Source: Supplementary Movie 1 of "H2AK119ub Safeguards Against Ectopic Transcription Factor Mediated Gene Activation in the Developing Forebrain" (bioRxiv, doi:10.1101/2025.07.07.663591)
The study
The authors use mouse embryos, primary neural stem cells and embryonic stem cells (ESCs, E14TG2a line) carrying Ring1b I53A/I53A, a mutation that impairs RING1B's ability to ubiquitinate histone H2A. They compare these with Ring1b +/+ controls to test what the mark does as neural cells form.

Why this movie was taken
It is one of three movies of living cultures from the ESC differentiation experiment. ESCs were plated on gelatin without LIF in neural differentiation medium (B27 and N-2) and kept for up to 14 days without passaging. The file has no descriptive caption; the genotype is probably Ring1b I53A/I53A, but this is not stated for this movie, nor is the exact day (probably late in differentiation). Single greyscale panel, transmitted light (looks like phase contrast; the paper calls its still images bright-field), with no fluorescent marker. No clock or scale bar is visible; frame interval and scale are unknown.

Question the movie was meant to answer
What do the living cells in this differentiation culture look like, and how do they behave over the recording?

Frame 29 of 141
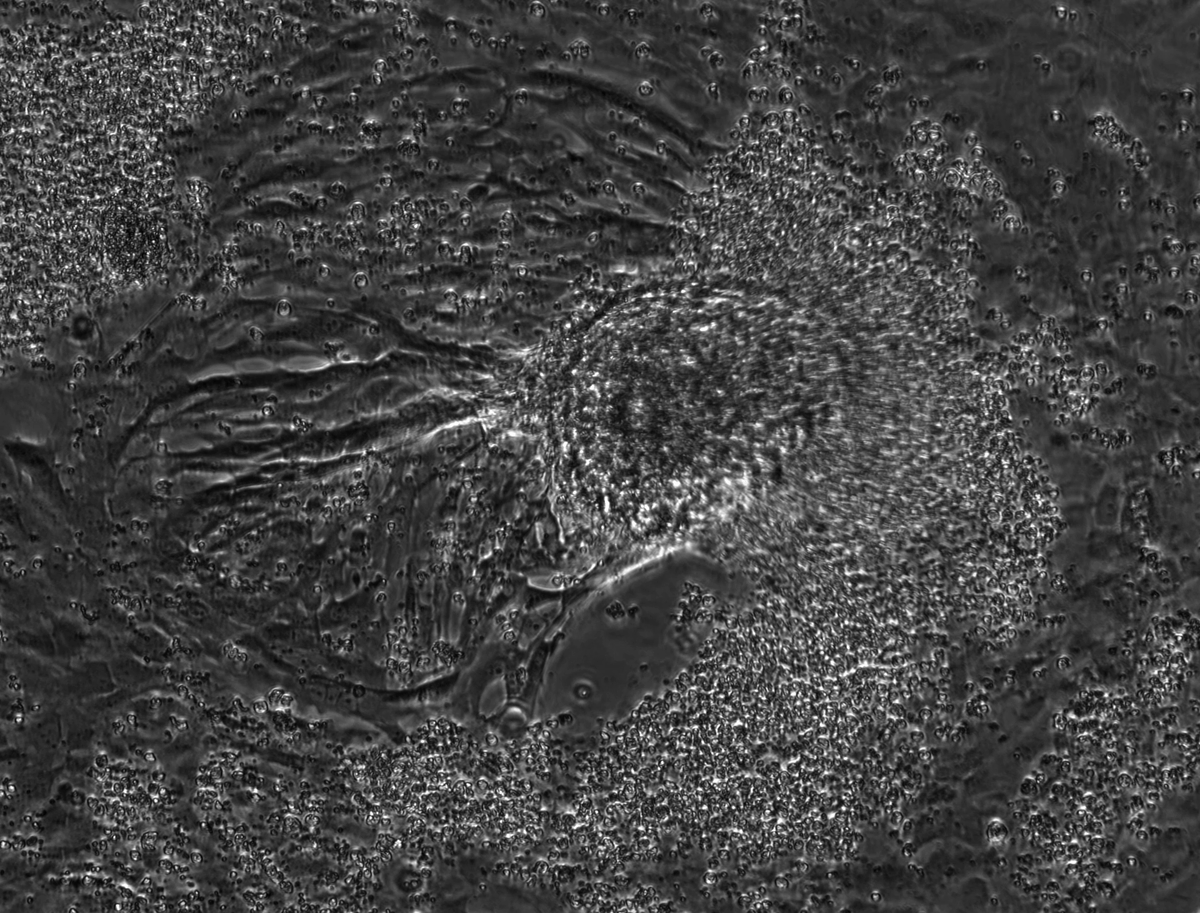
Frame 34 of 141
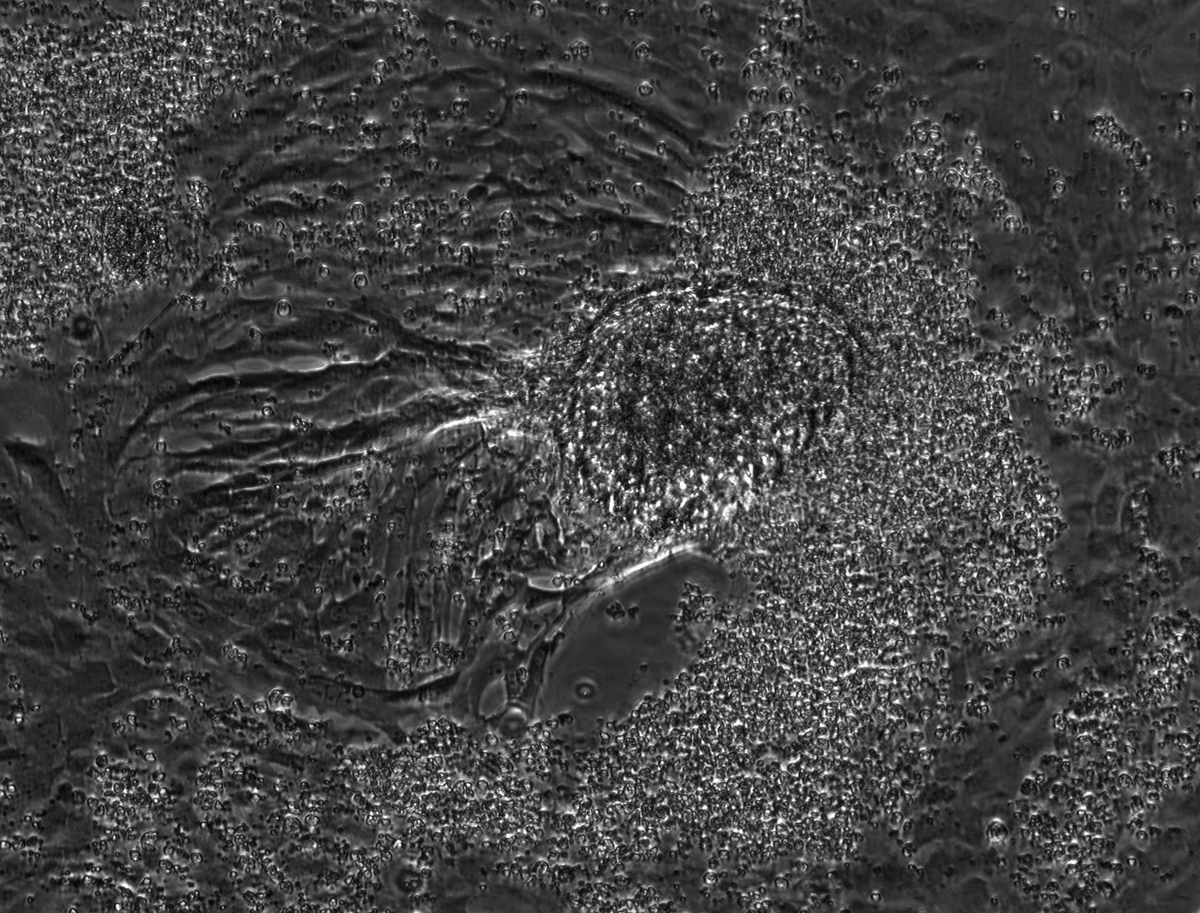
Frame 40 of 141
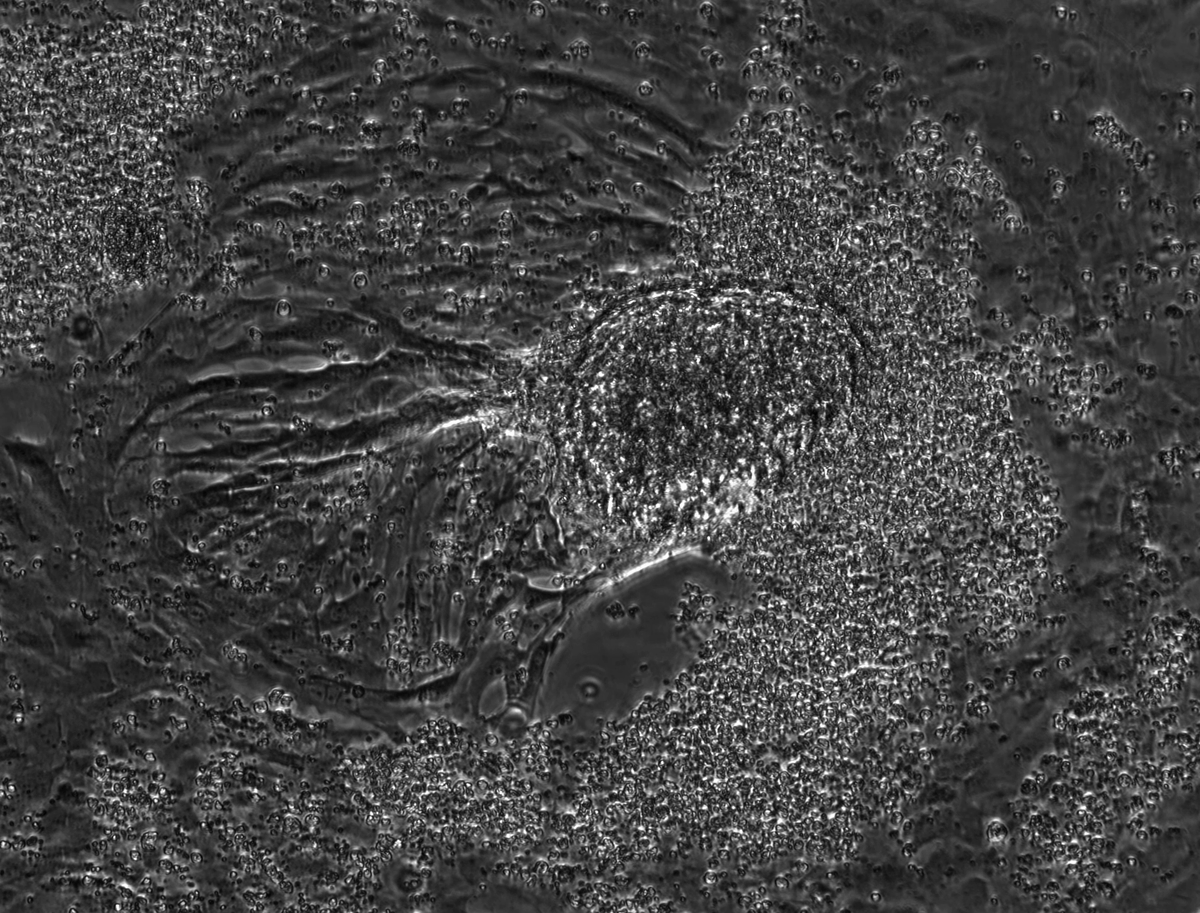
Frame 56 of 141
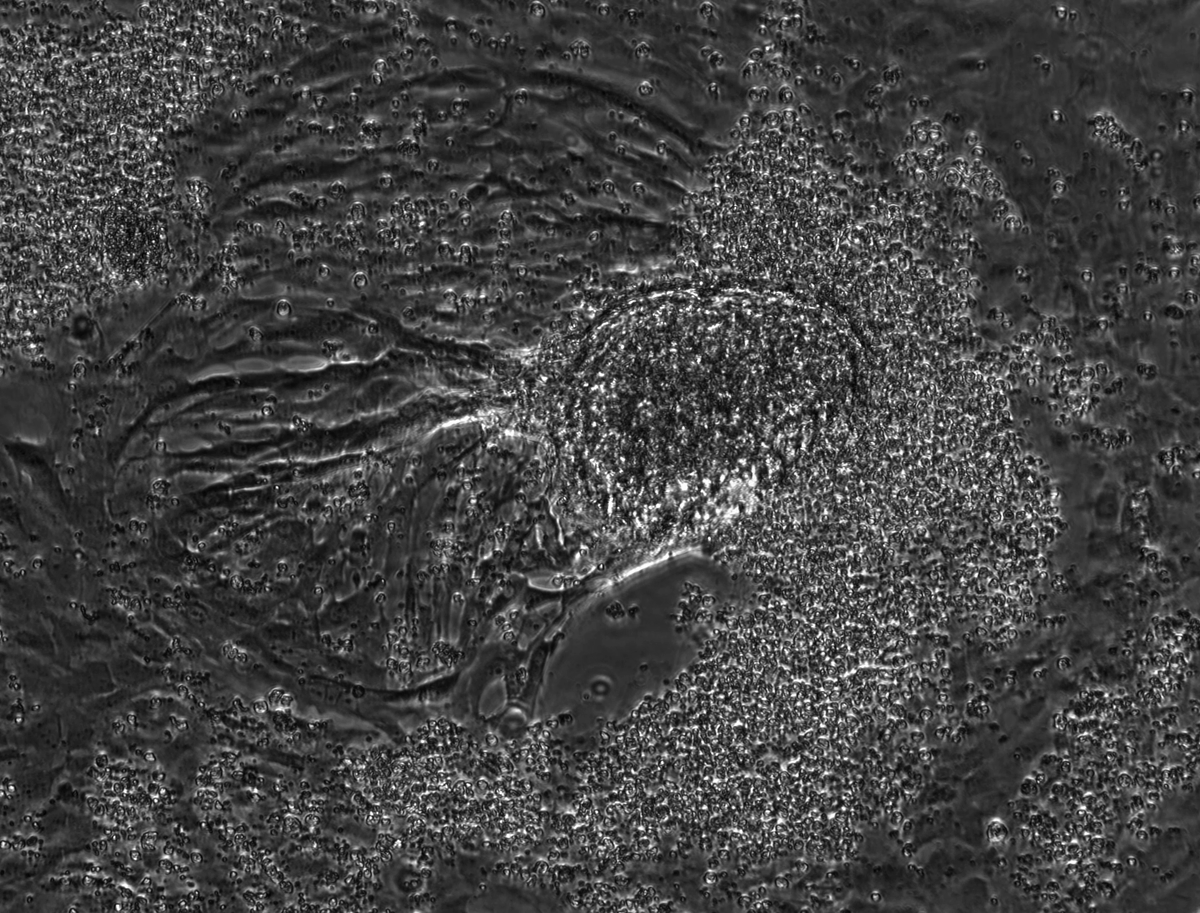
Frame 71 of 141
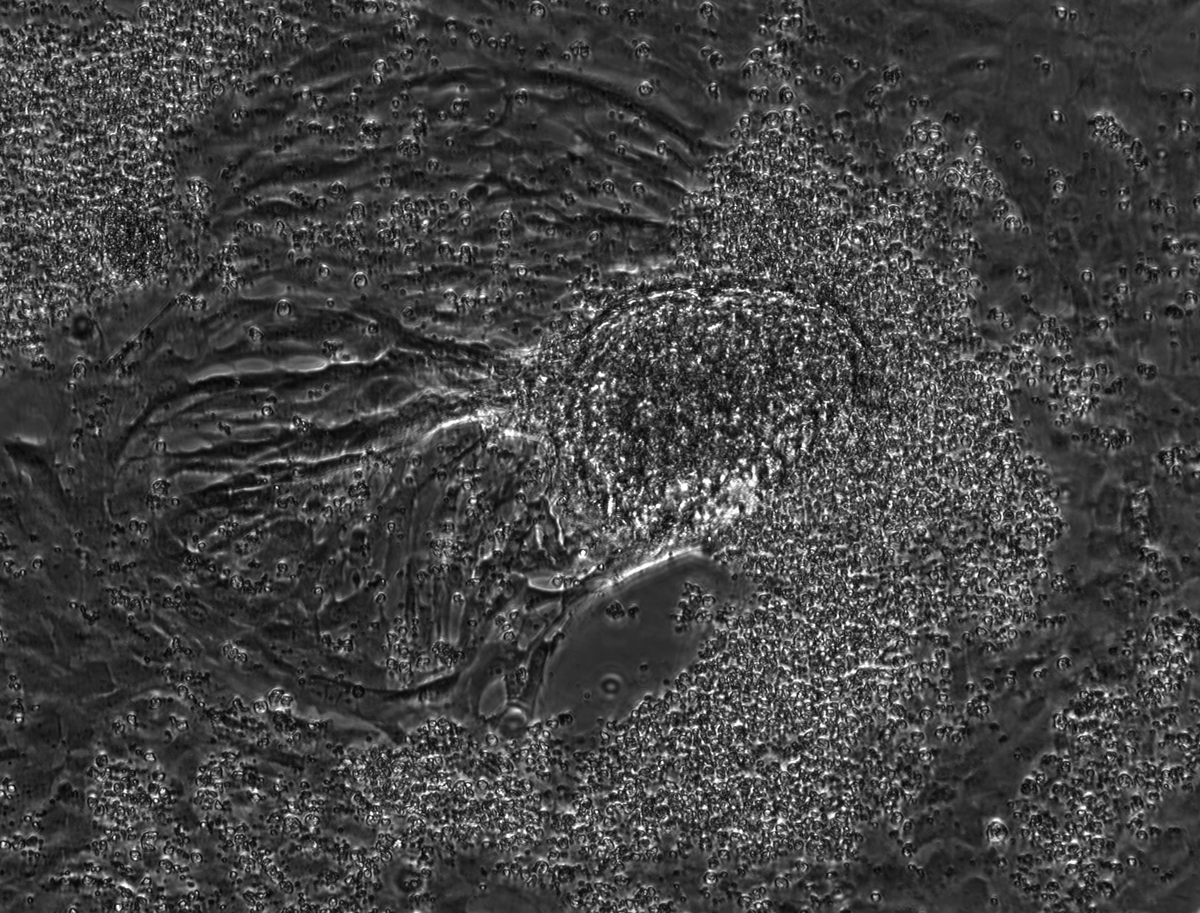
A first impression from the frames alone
A culture directed toward neural fate contains spontaneously contracting, relaxing, muscle-like tissue. Seen: the tissue shortens abruptly at frames 29, 73 and 118, smearing within a single exposure, and returns to rest each time, with no clear neurite network in the field. Established: fast, repeated, reversible shortening is typical of excitable muscle, and PRC1 marks help silence genes of other lineages. Inference: some cells probably took a muscle-like fate, which would fit failed lineage silencing if this is the I53A mutant. Genotype is unstated, and neurally induced cultures can produce contractile cells for other reasons, so the Polycomb link is open.

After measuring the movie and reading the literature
Beating heart-like tissue in a neural culture
A culture of mouse stem cells meant to become nerve cells contains a patch of tissue that twitches three times in the movie and returns to rest each time, probably as heart-like muscle, and the source paper already reports this for its mutant cells and not for its controls.

What could not be tested comes first. No filmed field was stained for muscle proteins, no drug or calcium test exists, the genotype of each file is unstated, and no control movie is supplied. The cause and the exact muscle type are therefore inferred.

What is seen is clear. In Movie 1 a mound and the cell carpet beside it shorten abruptly three times, from frames 29, 73/74 and 118, with peaks 45 and 44 frames apart. The mound and carpet move left mostly by 6-11 pixels while the bundles on the opposite side move right by up to 6, so the tissue draws together and the field does not shift. The three motion patterns are nearly the same (correlation 0.92-0.97), a quiet pair of frames shows no such motion, and all 51 sites checked return to their starting position between the first two beats. The beats are not copies of one another, although the file repeats one quiet frame. Tracking inside the mound is weak, because its texture changes as it contracts.

The other two movies beat too, making three of three fields. Movie 3 has four scrambled frames, 52-55, so its last intervals should not be used.

Repeated, alike, reversible twitching of a whole sheet is what coupled heart muscle cells do (established). The muscle-like reading is well supported by the motion, and cardiac identity is likely. Skeletal, smooth-muscle or non-muscle contraction remains possible, since there is no clock.

The source paper already reports this finding. It describes contracting clusters resembling cardiomyocytes in Ring1b I53A/I53A cultures, consistent across replicates and absent from +/+ controls, and cites these movies. Its Fig. 3 and Supplementary Fig. 3 show Myl3 and Gata4 raised in the mutant. Activating GATA6, SOX7 and SNAI1 in normal cells raises the same genes. Points against a simple Polycomb cause are that one mutant line was used, that the overlap is 38 of 280 raised genes, that beating is not described in the activated cells in the passages read, and that neurons still form in the mutant cultures. The nearest other paper opened, PMC8421500, finds meso/endoderm genes returning in EZH2-null human cells, with no beating found.

One detail was not seen in the paper. In Movie 2 the lower part of the strip contracts four frames after the upper part, in three of three beats. It suggests a weak link between two patches; Movie 1 does not show it.

Verdict: observation confirmed; muscle-like contraction supported; Polycomb cause untested here; the finding is the source paper's own.

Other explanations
1. Skeletal muscle (about 5%): also fast and reversible; regular, sheet-wide beats and the cardiac genes argue against it, no stain decides.
2. Smooth-muscle or non-muscle myosin contraction (about 6%): usually slower, but with no clock the real speed is unknown, so the images cannot exclude it.
3. Knock, focus jump or splice (under 1%): corners still, sides converge, smooth relaxation, beats not copies.
4. Contractile differentiation unrelated to Polycomb, for example a property of this clone (about 15%): untestable here; against it, the paper's +/+ comparison; for it, one mutant line and no counts of beating fields in the passages read.

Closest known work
Nearest: the source preprint 10.1101/2025.07.07.663591 (opened): same movies, observation and explanation. What is left as new is only the measurement of the beats.
PMC8421500 (opened in passages): EZH2-/- human ESCs re-activate meso/endoderm genes in neural induction; same logic, but PRC2, human, and no beating found in the matched passages.
PMC5385539 (opened in passages): Pcgf1 loss in mouse ESCs lowers mesoderm and ectoderm genes; opposite direction.
PMC4579347 (abstract only): RING1B ligase activity dispensable for early mouse development.
PMC5177603 (abstract only): EZH2-null human ESCs derepress developmental regulators.
PMC5148851 (abstract only): E14 ESCs and cardiac differentiation, including beating cardiomyocytes.

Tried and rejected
Drift, focus or lamp change; whole-mound translation; looped or copied beats; frame blending as the cause of smear at 29 and 118 (not excluded for 73); ratcheting between beats (0 px); travelling wave in Movie 1 (not resolved; beat 3 has 83 edge blocks one frame later than the main 312); absolute beat rate (no clock); a labelled control movie (none). My earlier statement that there were no duplicate frames was wrong: 13/15 in Movies 1 and 2, 137/138 in Movie 2, 52/54 in Movie 3.

